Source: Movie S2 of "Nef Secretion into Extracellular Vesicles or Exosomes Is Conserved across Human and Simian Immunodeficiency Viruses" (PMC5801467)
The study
The authors ask whether the Nef proteins of HIV and SIV are packaged into extracellular vesicles (EVs), using transfected human HEK-293 cells, infected primary macaque blood cells and plasma from SIV-infected macaques.

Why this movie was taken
It is part of the physical characterisation of the EV preparations. HEK-293 cells were transfected with GFP alone, the control for cells expressing GFP-tagged Nef. Vesicles were collected from the culture supernatant (low-speed spins, 0.22 µm filter, PEG 8000 precipitation), diluted in PBS and filmed in a ZetaView nanoparticle tracking instrument. There are no cells in view: a single grey-scale panel shows particles in liquid as bright spots on black. The instrument counts spots to estimate concentration and uses their Brownian motion to calculate diameters. The paper does not say whether the spots are seen by scattered light or fluorescence; the spots should not be read as a GFP signal. 450 frames; no time interval, clock or scale bar is given.

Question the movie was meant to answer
How many particles are in the EV preparation from GFP-transfected cells, and how do they move, as a measure of their size?

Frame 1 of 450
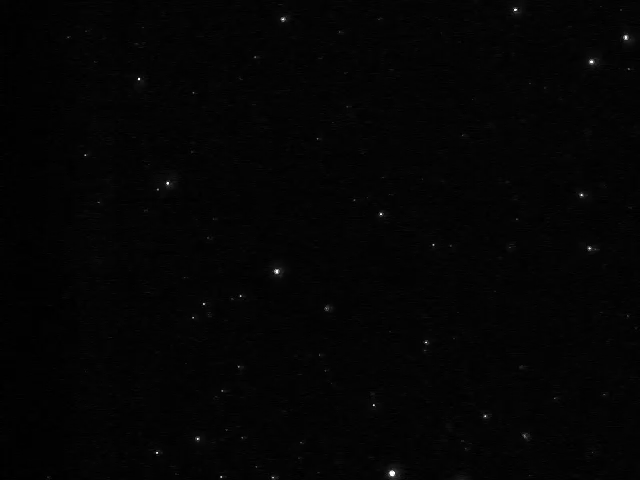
HEK-293 cells shed membrane-bound vesicles into their medium. From other work, some are exosomes, released when multivesicular bodies fuse with the plasma membrane, and others bud directly from the cell surface. The particles here come from cells expressing GFP alone, so they give the baseline against which vesicles from Nef-GFP cells can be compared. The 0.22 µm filter should have removed cells and most large debris, but PEG also brings down protein aggregates and, if serum was present, lipoproteins, so not every spot need be a vesicle.

In PBS the particles have no motility of their own. Collisions with water molecules push them about at random, and smaller particles diffuse faster, which is how the instrument derives a hydrodynamic diameter.

At the start the suspension is dilute and well dispersed: roughly two dozen distinct particles and several dozen fainter ones lie mostly apart, with no large clumps. Their brightness varies widely, which probably reflects a mixed population. If this is scattered light, modestly larger particles or small aggregates would look far brighter, although depth matters too, and the few ring-like spots are probably out of focus. A single frame cannot show diffusion, so size remains open, and brightness says nothing about GFP cargo.

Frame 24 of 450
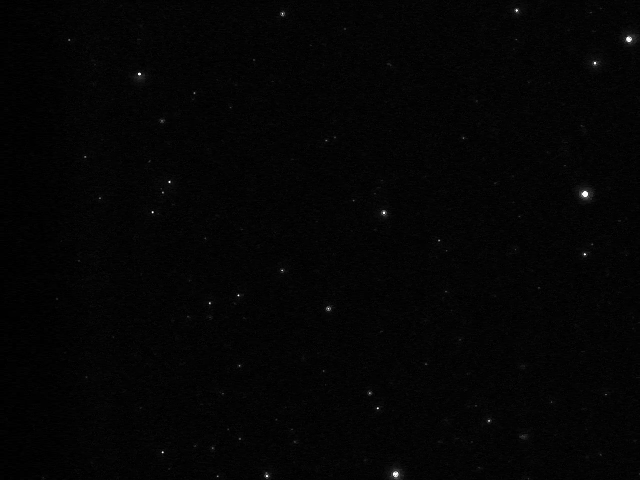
The particles are jostling independently in the buffer, as thermal diffusion predicts. Over 23 frames most can be re-identified close to where they began, but neighbours move by different amounts and in different directions: the ring-like particle barely shifts while others step several times further. These displacements nearly cancel across the field, so no current is needed to explain them. Without a time interval or scale, the steps give no diameter.

Brightness changes in two ways. The bright particle near the centre dims smoothly from about frame 10, and two smaller ones lower down fade similarly, which fits slow movement out of the illuminated or focal layer. One near the side edge, bright at the end, and one in the lower part instead jump between dim and bright from one frame to the next while hardly moving. Depth would not change that fast, so an irregular particle turning over is more likely if this is scattered light. Brightness at one moment is therefore weaker evidence of mixed sizes than I suggested at the start. Fadings and new arrivals roughly balance, so the visible number stays similar, and no clumping appears.

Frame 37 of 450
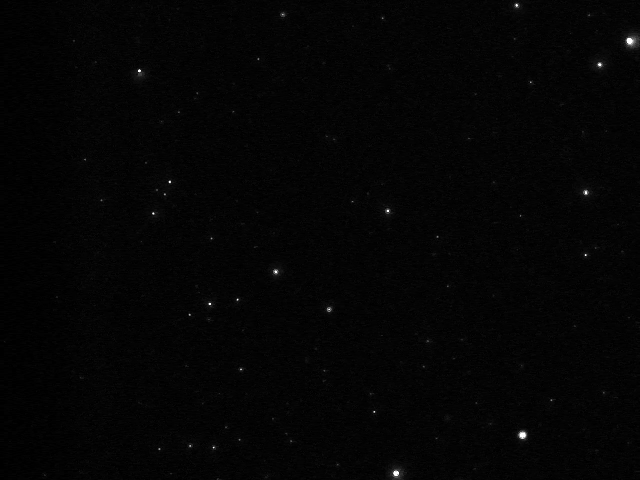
Thermal collisions still drive the particles, with little sign of a shared current: over these 13 frames neighbours step up, down and sideways. Several of the brightest particles barely move while some smaller spots travel further, as expected if the former are larger, but bright particles that move well spoil any simple rule.

The two kinds of brightness change persist. The particle near the centre that had dimmed now brightens again gradually as it wanders, and a few faint ones fade out or appear briefly, which fits passage through the illuminated layer. The lower particle instead flares, dims and flares again within a frame or two, almost in place, and two bright particles on the same side flicker out of step with it. Such repeated switching fits tumbling of irregular particles or aggregates, if this is scattered light, though optical interference is possible. Instantaneous brightness is thus a poor guide to size. No merging or clumping is visible.

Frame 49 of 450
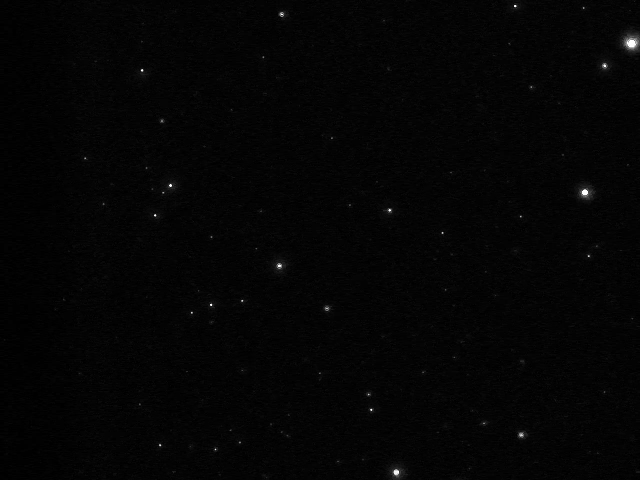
The particles keep diffusing singly, and the brightest are the least mobile. Four bright ones, including the switching particle in the lower part, shift very little, while several fainter ones step clearly further. This supports larger hydrodynamic sizes for the bright ones, although a ring-like spot of modest brightness also hardly moves. Directions cancel across the field, so no shared drift is detectable.

The lower particle switches between dim and bright many times, while a bright one on the same side flares twice and a particle near the upper edge flashes strongly once. They are not in step, which argues against fluctuating illumination. Tumbling remains likely: small vesicles should rotate too fast to flicker visibly at ordinary video rates, so these are probably larger, irregular particles, perhaps aggregates formed during PEG precipitation, after filtration. Interference remains possible.

Elsewhere, one faint particle brightens as others fade, probably through changes in depth. The visible number stays similar, with no merging.

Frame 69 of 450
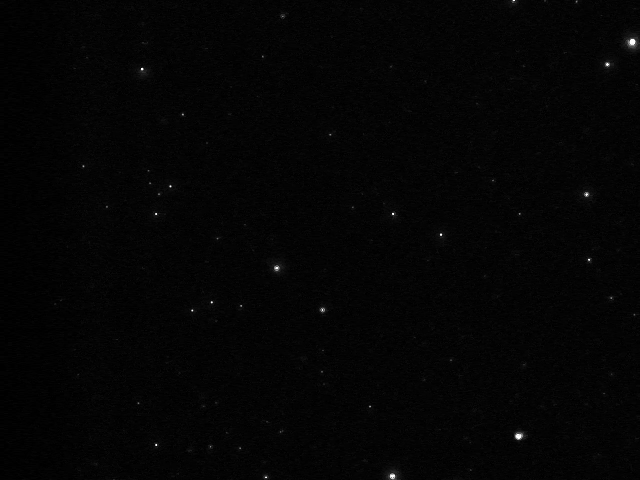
The suspended particles keep diffusing independently, but this interval weakens my claim that the brightest are the least mobile. The bright particle near the lower edge and the ring-like one near the centre shift as far as many faint particles, while several small ones barely move. Because random steps often retrace, net displacement over one interval ranks size poorly; many steps per track are needed. Directions are mixed, with no clear shared drift.

Three bright particles on one side still flicker. The lower one almost disappears in place, then returns brighter than before. The other two dim, flare and dim at roughly the same moments, so not all are out of step; a steadier neighbour between them argues against a general illumination change. Chance overlap of tumbling remains plausible, and interference is not excluded.

One faint particle disappears beside its neighbour without that neighbour brightening, so it probably left the visible depth rather than fused. New arrivals partly offset such losses, and no clumping appears.

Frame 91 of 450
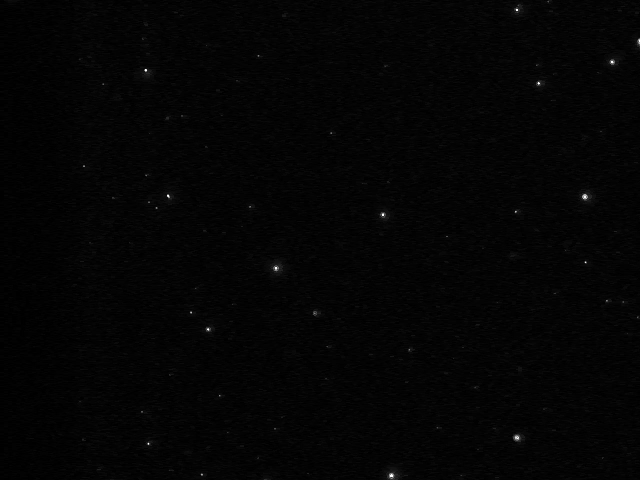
The particles diffuse in small steps up to frame 90, then nearly all jump at once between frames 90 and 91, moving about five times further than in an ordinary frame step. The ring-like particle and a neighbour shift one way, the bright particle near the upper corner shifts the other way and starts to leave the field, and others move along the field's height. Such mixed directions argue against a shared current, and diffusion should not speed up suddenly, so the recording probably skips some time here. Counted as an ordinary frame step, this jump would make particles seem too small. The bright particle left of centre and the one at the lower edge still barely move, consistent with larger size.

Before the jump, a small particle high in the field and another below and left of centre brighten gradually from almost nothing, while the flickering one near the upper edge fades almost to nothing. All fit drifting through the illuminated depth. The particle right of centre is also nearly lost at frame 90 but bright again at 91, so that was a passing dip. The lower particle keeps switching, partly out of step with the other flickering ones, so tumbling remains plausible. No merging is evident.

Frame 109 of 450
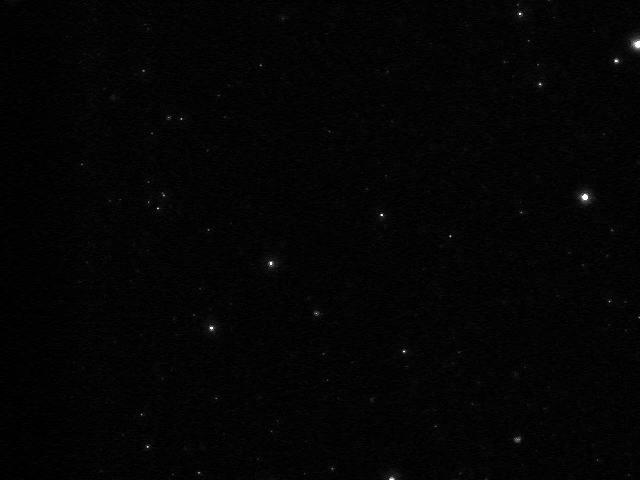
The particles keep diffusing one by one, in mixed directions and without the sudden jump seen at the end of the last interval. The bright particle left of centre, which I had called almost immobile, now wanders steadily and travels about as far as any easily followed particle. That removes it as good evidence that bright means large. The ring-like one still hardly shifts.

One bright particle near the side flares around frames 100–103 and again at 109, dim in between and almost in place, while its neighbours stay fairly steady. The flickering lower particle is mostly a dim blur here, broken by a one-frame flash at 101. That flash falls within the other's first flare, but nothing matches the second. This loose timing supports tumbling of separate irregular particles over an illumination change, though interference or, for the lower one, loss of focus remains possible.

Two bright particles on the opposite side fade within about ten frames and stay faint, while the one below and left of centre brightens, probably by moving in depth. One fading particle passes very close to a neighbour, but both stay distinguishable, so I see no fusion or aggregation.

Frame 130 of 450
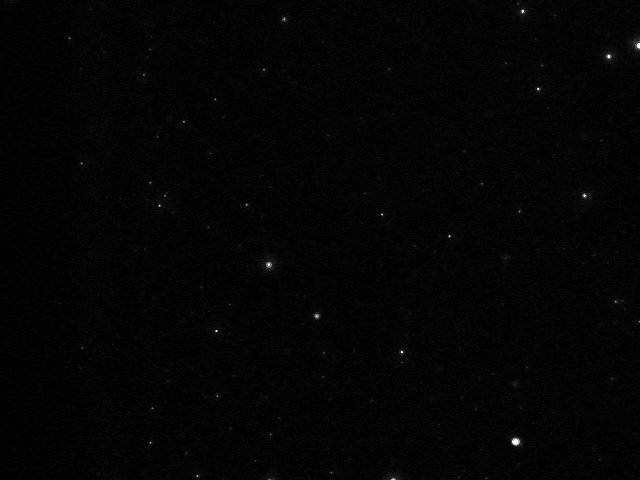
The particles keep diffusing independently, and the flickering lower particle now gives a clearer picture of its behaviour. It recovers from its blur, then switches between a bright disc and a weak patch every few frames and ends bright, while shifting very little. When not saturated it is sometimes stretched or two-lobed, along different axes in different frames. Such switching almost in place makes a simple loss of focus less likely than I allowed last time. A large, irregular particle or aggregate tumbling through different orientations fits better, though interference is still possible. The bright side particle flickers just as fast around a fairly constant average: it is bright at frame 129 and dim at 130. Its timing does not follow the lower particle, so changing illumination cannot explain both.

Another bright particle, below and left of centre, dims steadily to a compact point as it wanders, probably by leaving the brightest depth; the one right of centre fades similarly. The former moves further than most of the bright ones, again showing that brightness is a poor guide to size.

One faint particle vanishes while its close neighbour neither brightens nor slows noticeably, which favours loss from view over fusion. A few faint arrivals elsewhere partly offset such losses, and no clumping appears.

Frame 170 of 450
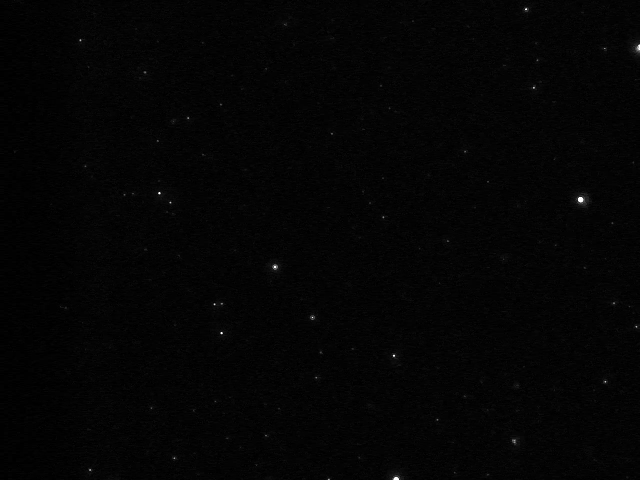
The particles keep diffusing singly, and the two main flickering ones give the best test yet of a shared cause. The bright side particle switches between bright and dim within a frame or two throughout, with no lasting trend, while it shifts only a few pixels. The lower particle does the same, usually at other moments; at frame 170 it is an uneven patch while the side one is bright. The particle just left of centre changes only slowly. A common illumination change cannot explain this; separate tumbling, perhaps of irregular aggregates, still fits, with interference not excluded.

The particle near the upper side corner, by contrast, fades smoothly to almost nothing from about frame 158, probably by moving in depth. Left of centre, two small particles come into view and stay close together without merging. Higher up, one close neighbour brightens as the other dims, so exchanging their identities would give false step lengths and hence false sizes. No clumping appears.

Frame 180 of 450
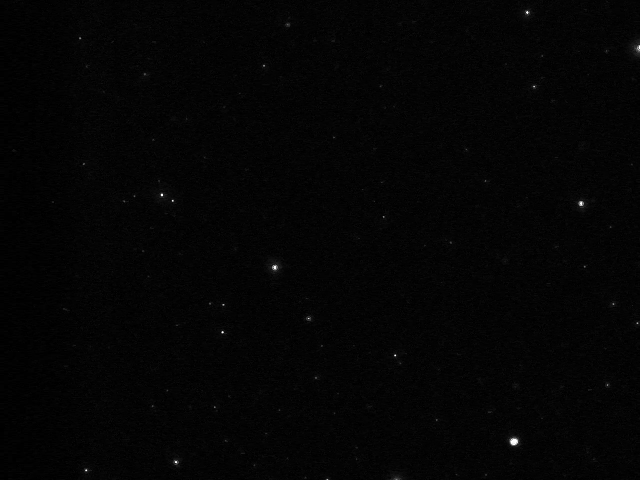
The particles keep diffusing independently, and the two main flickering ones have traded states. The bright side particle collapses within two frames and recovers only slightly by the end, whereas the lower one stays a weak, uneven patch until about frame 175, then flares to a bright disc without leaving its place. Because one falls well before the other rises, neither shared illumination nor a coupled exchange explains them; separate tumbling of irregular particles or aggregates still fits, with interference possible.

The two small particles that came into view left of centre move clearly apart, so they were chance neighbours, not a bound doublet. The bright particle above them hardly shifts, while the ring-like one, earlier among the least mobile, now steps further, so single-interval displacement still cannot rank size.

The particle at the lower edge almost disappears, probably by crossing out of the field. Other particles fade or brighten, probably through depth, and I see no clumping.

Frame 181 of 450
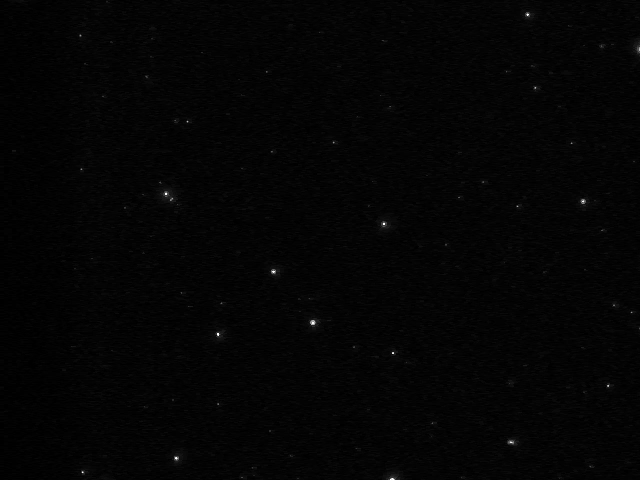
The suspension changes more in this single frame step than over most earlier intervals, probably because the particles kept diffusing while nothing was recorded. Nearly every traceable particle shifts in its own direction, and many faint ones can no longer be matched, so neither a current nor a moved field explains it. I suspected a similar skip near frame 91; two jumps about 90 frames apart suggest recording in blocks, and tracks should be cut here before sizing.

An unseen gap also explains the brightness changes. The flickering lower particle drops from a bright disc to a small patch almost in place, consistent with tumbling, but the speed cannot be judged. The ring-like particle brightens to a compact spot, and a faint particle near the centre apparently becomes bright, probably by moving in depth, although a newcomer could have replaced it. The close pair at upper left draws nearer yet remains two particles, so I see no fusion or clumping.

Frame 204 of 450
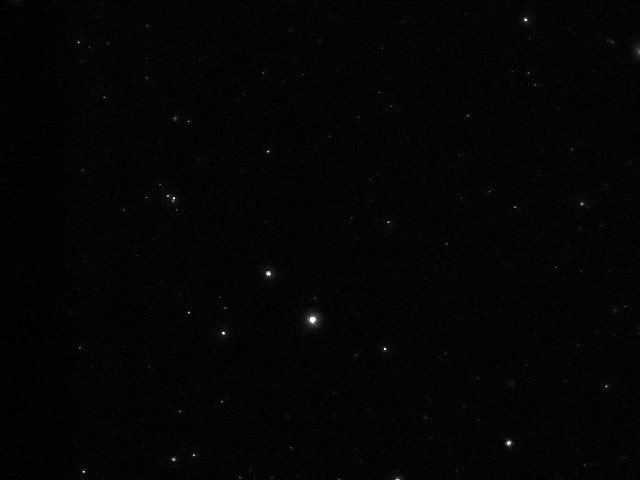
The particles resume ordinary diffusion after the jump, wandering small distances in mixed directions. The bright particle just below the centre brightens almost continuously and ends as the brightest in the field with a wide halo, probably by moving into better-lit depth. It hardly shifts and visibly captures no neighbour, so growth by aggregation is unsupported. Another nearer the centre looks like a faint point at the last frame but was well over twice as bright one frame earlier, so it is flickering rather than leaving.

The two earlier flickering particles stay independent, each switching between bright and dim every frame or two without following the other. Separate tumbling still fits, with interference possible.

At upper left, what I called a close pair now shows several small particles, as the bright member fades and others become distinguishable. A loose chance group or a dispersing aggregate could look like this, but no separation event is visible. Counting them as one particle would lower the measured concentration.

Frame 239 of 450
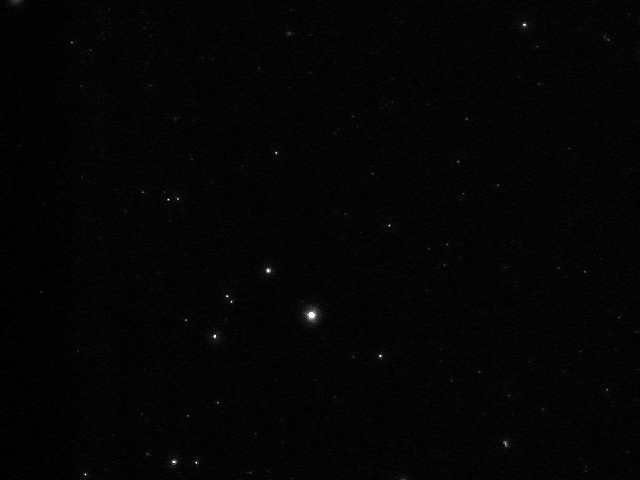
The particles keep diffusing one by one. The brightest, below the centre, and its bright neighbour shift only a few pixels, while several smaller spots travel about twice as far in differing directions. That agrees with larger hydrodynamic size, but one interval is still a weak test. The brightest particle also keeps its halo throughout, so its earlier rise has levelled off, probably because it now stays within the best-lit depth.

The upper-left group supports chance neighbours over a fixed aggregate: its members alternately fade and brighten, briefly line up as three, and end as two further apart. Left of centre, two small particles brighten early and wander side by side with changing spacing and orientation, so a rigid doublet is unlikely.

The flickering side particle keeps switching, but its flares weaken and it is almost lost after frame 228, while the lower one goes on switching to its usual brightness. Two processes probably combine in the side one: tumbling gives the fast flicker, and movement out of the lit depth the slower loss. I see no fusion.

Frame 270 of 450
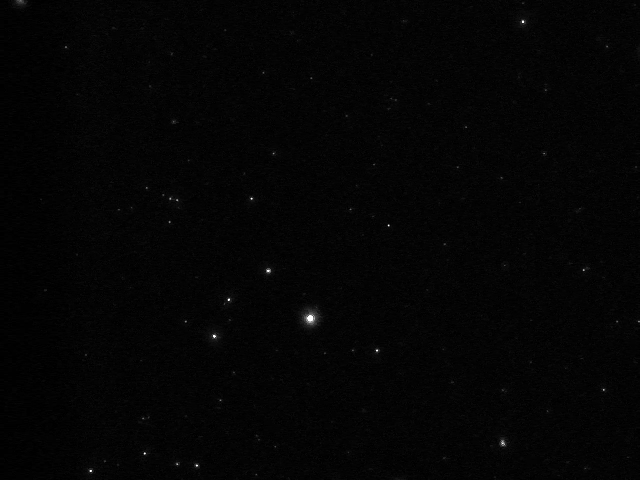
The particles keep diffusing one by one, and their mobility again fits a mixed-size suspension: four of the brighter ones, including the brightest, shift less than four pixels, while several faint ones step seven or more in differing directions. One small spot hardly moves, so the link remains loose. There is no abrupt jump; if recording runs in 90-frame blocks, the next should fall immediately after this frame.

The lower particle stays mostly bright around frames 251–260, then switches within single frames between patch and disc, almost in place. The brightest particle instead dims smoothly by about a third to a half near frame 257 and recovers by 265, at a time when the lower one is bright, so changing illumination is unlikely. Tumbling still fits the lower particle, with interference possible, and movement in depth could explain the slower dip.

Left of centre, the fainter of two close particles swings from one side of its neighbour to the other with varying spacing, then dims. That supports chance neighbours over a rigid doublet. Elsewhere, one particle brightens from about frame 249 while another near the lower edge fades, probably through depth. I see no fusion or clumping, and the visible number stays similar.

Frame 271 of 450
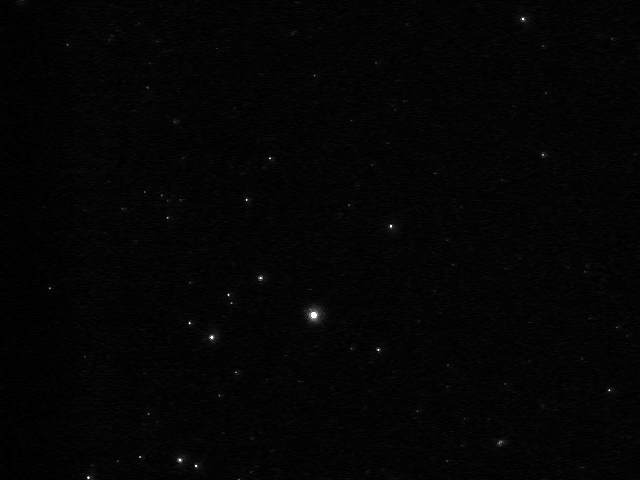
The particles make the jump expected here, probably because they kept diffusing through an unrecorded gap. The third break falls 90 frames after the last, so I now favour block recording strongly over any physical burst of motion, although no clock confirms it. In one frame step the brightest particle moves about four pixels, more than its net shift over the previous 31 frames, and its bright neighbour above and to the left moves about eleven. Directions differ and several bright particles barely shift, so a current or a moved field explains it poorly.

Most bright particles remain recognisable, so the blocks sample largely the same particles and are not independent counts.

A particle near the lower edge brightens, one right of centre gains a halo and some faint ones cannot be matched, probably through movement in depth. The flickering lower particle weakens almost in place, but the gap hides how fast. The close pair left of centre still shows two spots, though the fainter may be a newcomer. I see no fusion or clumping.

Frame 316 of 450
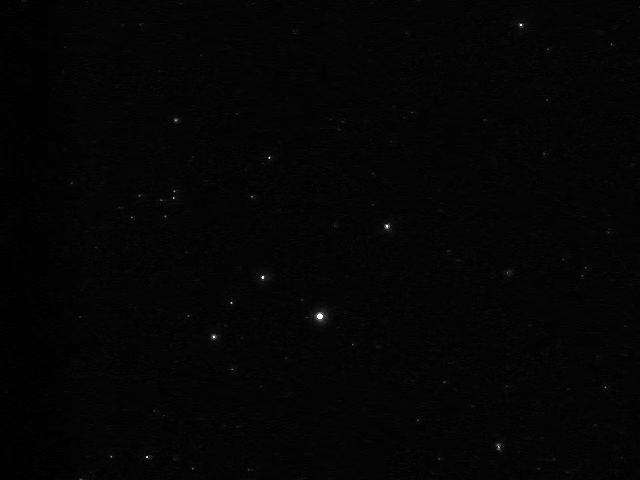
The particles diffuse one by one with no abrupt jump, as expected inside a recording block. Across the field the brighter particles travel less than the faint ones, as a mixed-size suspension should, but with exceptions: the brightest creeps about six pixels, mostly in the first half of the interval, while a small spot well above it ends almost where it began. Its bright neighbours move less and in different directions, so its course is probably chance rather than a current.

The lower particle flickers throughout, with single-frame flares as late as frames 310 and 313. Right of centre, another particle also flickers from frame to frame, without following or opposing the lower one. Separate tumbling fits both, with interference possible.

At upper left, three particles crowd together near 293; one then dims and the others stand apart, so close approach did not visibly make them stick. Left of centre, one of the pair fades without its partner brightening, favouring loss from view over fusion. Several spots near the lower edge also fade or leave, outpacing clear arrivals there; in so dilute a suspension, such losses can shift a count.

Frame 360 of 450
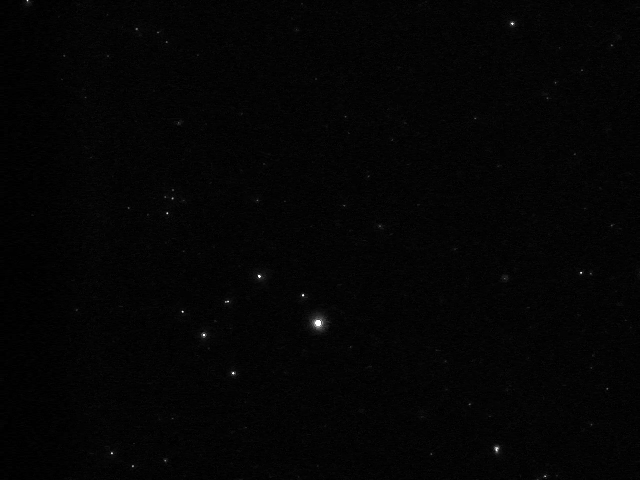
The particles keep diffusing without an abrupt jump, so this interval also fits a single recording block. The brightest creeps about seven pixels toward the lower edge in small, mostly one-way steps, whereas its bright neighbour above moves down and then retraces. Chance could still produce the creep, but settling of a large, dense particle is possible if gravity acts along that axis. Several others, including bright ones, end displaced to the left, so a weak, uneven drift may be present; left in the tracks, it would make particles seem too small.

The brightest also dims smoothly by about a third twice, near frames 320 and 345–355, and recovers each time. Right of centre, a flickering bright particle fades to a smudge, while a small one above the brightest gradually sharpens. Movement in depth explains these slow changes. The lower particle keeps switching between disc and uneven patch, consistent with tumbling.

Left of centre, two small particles come within a few pixels by 353 and nearly touch by the end. Their images overlap but their brightness gives no sign of fusion, and binding cannot be excluded yet.

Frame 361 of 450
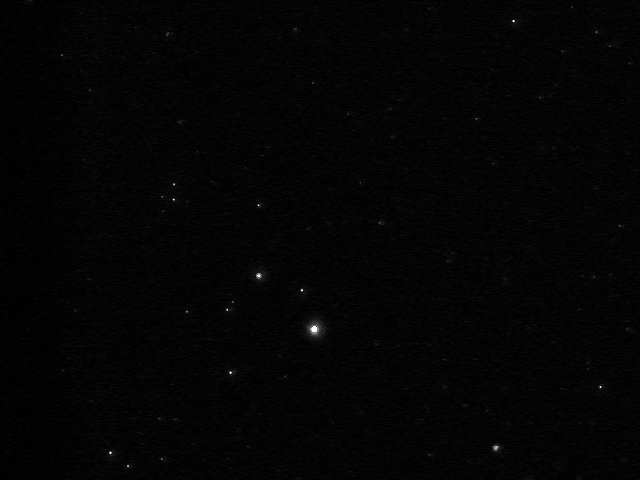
The particles make a fourth jump, 90 frames after the last, which fits diffusion through another unrecorded gap between blocks. The brightest shifts about seven pixels, mostly toward the lower edge, in one frame step, as far as during the previous 44. The small particle just above it moves about five the opposite way and its bright upper neighbour barely shifts, so a shared current is unlikely. The brightest particle's continued descent is compatible with settling of something large and dense, but chance remains possible.

Left of centre, the two small particles that had nearly touched now lie well apart, if they are the same two. That weakens the binding I left open and favours chance neighbours.

The halo-ringed particle below them disappears, and the fading one right of centre is almost lost, probably through movement in depth, while one near the opposite side brightens or arrives. The lower particle keeps its place and much the same brightness, which says little, since it can switch within a single frame. I see no clumping.

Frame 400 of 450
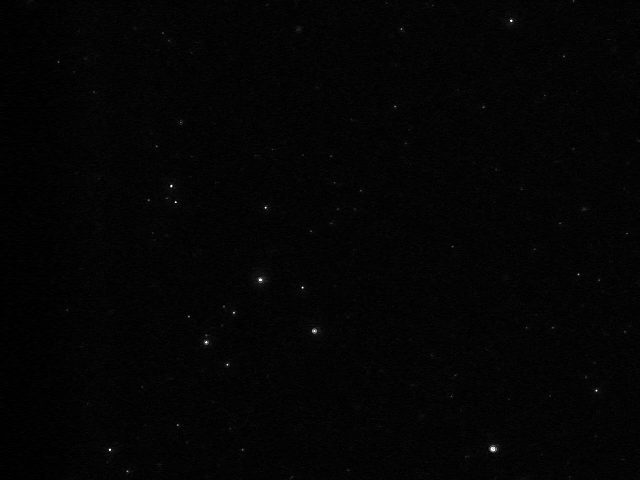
The particles diffuse singly with no abrupt jump, as expected within a recording block. The brightest particle stops its apparent descent: it moves down only slightly, then turns back, ending about two pixels from where it began. Steady settling should have continued, so I now favour chance for its earlier creep.

That particle dims gradually from about frame 383, keeping its halo past 393, and then halves in brightness at 400, leaving a small ringed spot almost in place. Over the same frames a faint particle lower left of centre brightens strongly, close to where the halo-ringed one vanished at the jump and perhaps the same particle returning, so a general loss of light is unlikely. The slow part of both changes suggests a shift in depth, though tumbling of an irregular particle is not excluded. The brightening one has a faint neighbour that draws closer but stays distinct, so fusion is not what brightened it.

The flickering lower particle switches every frame or two, with a brighter spell from 387, consistent with tumbling. Left of centre, the close pair nearly fades out, then two spots reappear in a different arrangement, which argues against a rigid doublet, though newcomers are possible.

